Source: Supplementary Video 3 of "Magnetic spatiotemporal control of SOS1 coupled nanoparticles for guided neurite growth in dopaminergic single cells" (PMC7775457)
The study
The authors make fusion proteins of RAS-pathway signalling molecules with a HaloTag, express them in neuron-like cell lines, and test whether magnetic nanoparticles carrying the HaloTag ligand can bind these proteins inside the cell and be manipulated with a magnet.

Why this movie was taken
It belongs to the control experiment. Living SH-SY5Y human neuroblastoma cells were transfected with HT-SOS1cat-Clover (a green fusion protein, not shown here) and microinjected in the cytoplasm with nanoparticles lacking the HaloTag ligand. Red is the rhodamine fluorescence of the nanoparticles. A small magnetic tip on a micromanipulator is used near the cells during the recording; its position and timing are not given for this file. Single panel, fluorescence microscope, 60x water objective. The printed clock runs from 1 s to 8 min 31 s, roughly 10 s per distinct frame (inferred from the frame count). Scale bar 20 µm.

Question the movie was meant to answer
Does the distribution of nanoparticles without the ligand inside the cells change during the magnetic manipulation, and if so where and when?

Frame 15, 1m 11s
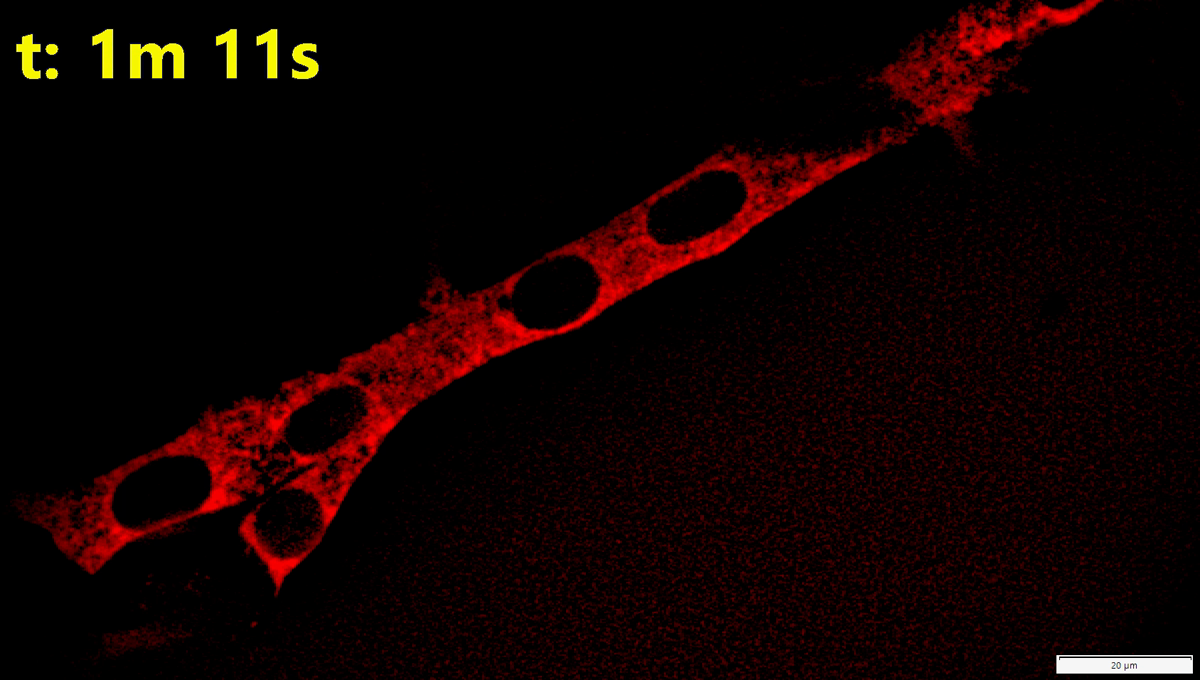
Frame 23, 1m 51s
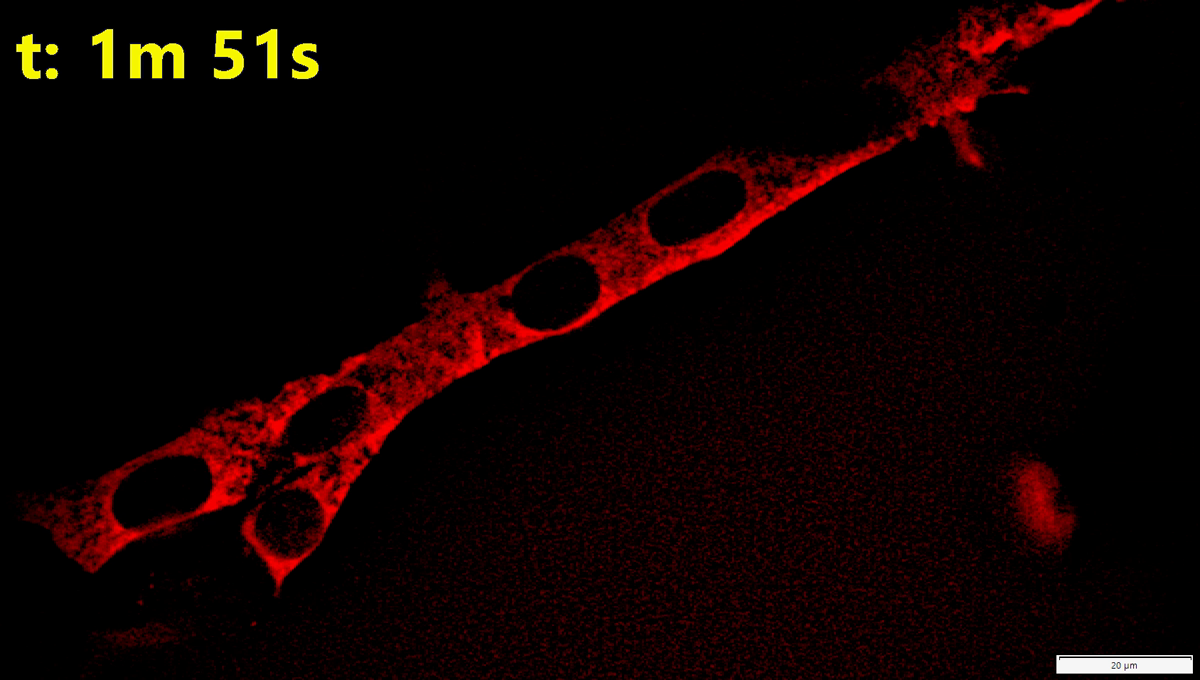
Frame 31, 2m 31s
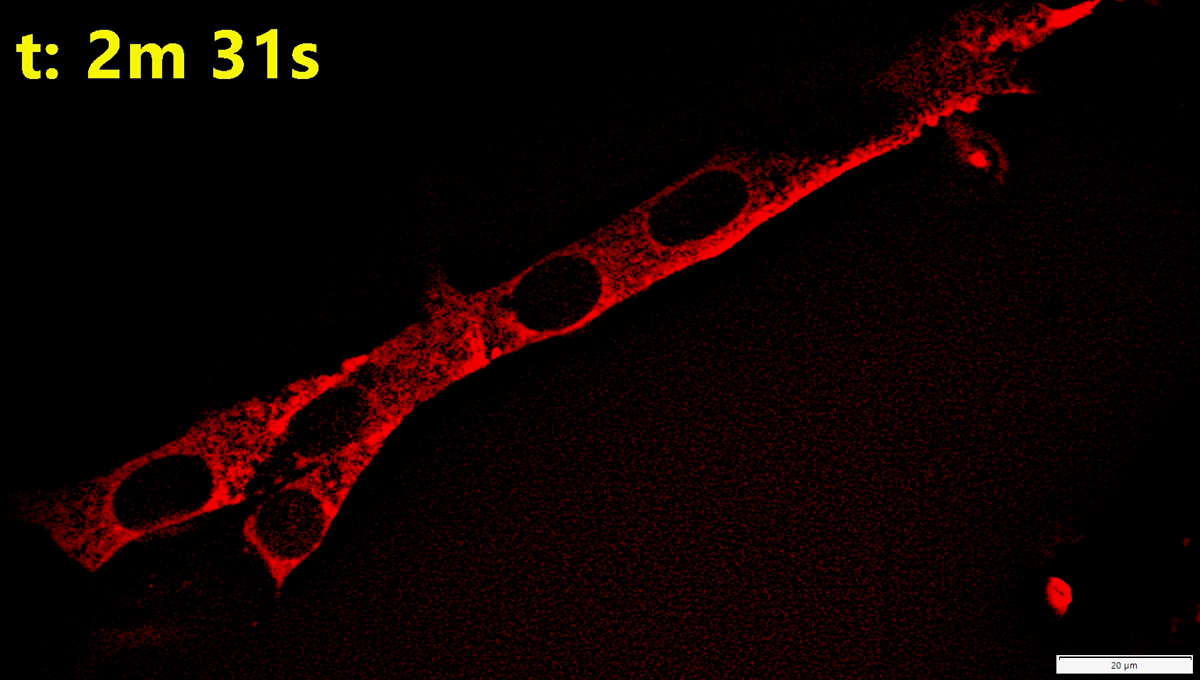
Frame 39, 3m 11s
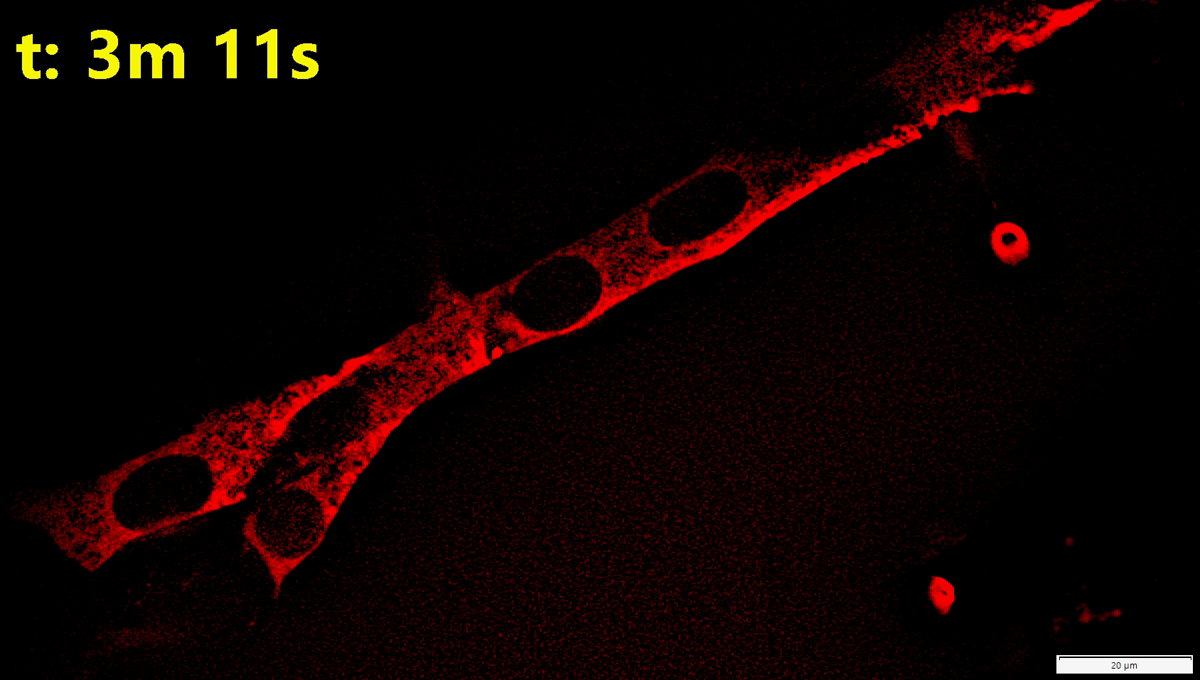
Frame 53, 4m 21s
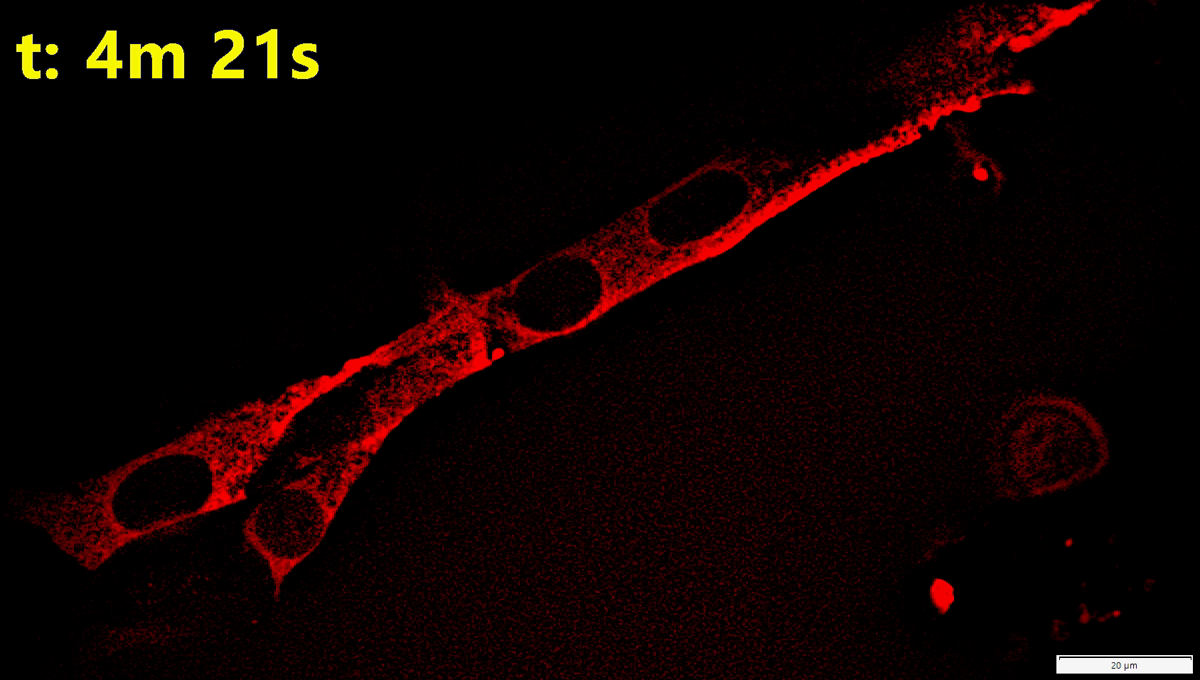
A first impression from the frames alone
A particle-loaded bleb creeps, is torn off and is apparently captured by the tip, and a new one loads at the same site. Seen: a bright core builds at the spike's end, creeps outward 1-2 µm until 3 min 1 s, then is gone. At 3 min 11 s a ring about 6 µm wide lies about 11 µm farther out, with a faint streak back to the spike. By 3 min 21 s the ring is gone and a hazy round body sits farther along the same line, next to a tip clump that has not moved. A new core begins growing at the spike at once. Inference: particles acting together load the membrane until it separates from the cortex or its tether breaks, then the site refills like a dripping tap. This would be magnetic extraction of a cytoplasm-filled vesicle from a living cell using particles with no binding ligand. Pulling membrane tethers with magnetic beads is established; repeated shedding from one site driven by free cytosolic particles is less familiar.

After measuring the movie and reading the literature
Particle-filled bead leaves cell toward magnet tip
In one cell filled with magnetic nanoparticles, a bright bead built up at the end of a spike near a magnetic needle, disappeared from the spike as a bright body appeared farther out on the same line, and seems to have ended up stuck to the needle, while a second bead built up at the same place.

What is missing comes first. There is no membrane dye, no fast imaging and no run with an unmagnetised tip, and none of these can be made from the files. Everything below rests on one spike of one cell, with one clear event.

A thin spike on the cell's magnet-facing side has no bright core before the tip arrives. One then builds at its end, to 174 saturated pixels, and creeps about 1.9 µm outward by 3 min 1 s. In the next image it is gone and a red ring lies 12.2 µm farther out with a faint thread pointing back. Ten seconds later the ring is gone and a broad disc has appeared beside the tip, whose clump has stayed within about a pixel. When the tip is later moved 219 pixels, the disc moves equally. The reader's observation is sound.

The Clover channel of the same recording adds a test the reader did not have. At a clock one second earlier it shows a 1.6 µm green spot on the same line, 5.0 µm short of the ring, while the channels register within a pixel. A moving body caught twice explains this best. The green suggests cytosolic protein, but tip debris is green too, and the core's green before departure is barely above noise.

Ring and disc are probably defocus patterns of a packet 1.5-2 µm wide. A surrounding membrane, a breaking tether and the magnetic cause are untested. The tip was shifted sideways one image before the first loss and two images before the second, so mechanical disturbance or flow may have helped.

The site reloads at once, 20 to 161 pixels. The second core disappears near 5 min 55 s, but the spike's signal rises, no flying body is seen and the disc gains only 3%. It may have thinned into the flared thread. The "dripping tap" is not established.

In the only other independent recording a bead forms on a thread when the tip comes close, but stays attached (by eye). Loading is seen in 2 of 2 recordings, detachment in 1 of 2.

The paper shows the disc unlabelled in Supplementary Fig. 2h; its legend and the passages read do not mention release. Fig. 5 and Figs. 1-3 were not opened. The nearest paper opened, from the same group, reports particles gathering at the membrane and neurite tip. New here is a single apparent departure and capture of a loaded spike end: a new case of a known kind.

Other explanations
1. Unrelated debris. For: debris on the tip. Against: core loss, thread, line and green spot coincide within 10 s; no other such green blob in the region searched. 0.08.
2. Disc is a tip reflection or out-of-focus clump. For: moves with the tip. Against: absent at frames 37-39 with the clump in the same place. A small tilt is not excluded. 0.1 for the disc alone.
3. Bare aggregate escaping through a hole, without membrane. For: no membrane marker; debris also green. Against: Clover spot on the body; a similar bead on a continuous thread in the ligand movie. 0.35.
4. Tip movement or flow, not magnetic pull, breaks the spike. For: the tip was moved sideways between frames 35 and 37, one image before the first loss, and between frames 67 and 69, two images before the second. Against: the core loads and creeps with the tip still, and the body travels toward the tip. The two causes are not separable here; 0.25 as a contributor.
5. Focus, bleaching or splice. Against: bright-pixel cell mean 131.0, 130.8, 130.3 over frames 37-41. Under 0.03.
6. For the second loss only: the core thins into the flared thread rather than leaving. For: spike signal rises, no flying body, disc +3%. 0.6.

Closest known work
Nearest opened: PMC6787644 (keyword passages): same group and tip method; microinjected particles gather at the inner membrane and neurite tips of induced neurons. What is left as new: one apparent departure and capture of a loaded spike end. PMC7775457 (opened, source): loading yes, release not described. PMC7555211 (keyword passages): taken-up particles and magnetic pillars give protrusions, neurites and cell attraction; no shedding in passages read. PMC7469254 (keyword passages): nano-tools for single-cell sampling; no free cytosolic particles in passages read. Search abstracts only, not opened: PMC7450064 (magnetic needle pulling membrane components), PMC11900186 (tension beads membrane tubules). Membrane tether pulling by magnetic beads is established knowledge. The open search found no identical event; paywalled work was not reachable.

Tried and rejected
Ring as a 6 µm vesicle: rejected as probable defocus. Red-signal balance between core, ring and disc: not usable (display saturation, processing). Rise of the disc from 406,503 to 925,766 at 6 min 31 s - 7 min 1 s: cause unclear, not counted as capture. Automated blob list in Video 7: swamped by intracellular texture, so that movie was judged by eye and its negative result has no measured detection limit. Repeated "dripping tap" shedding: withdrawn as a finding, one event plus one ambiguous loss.

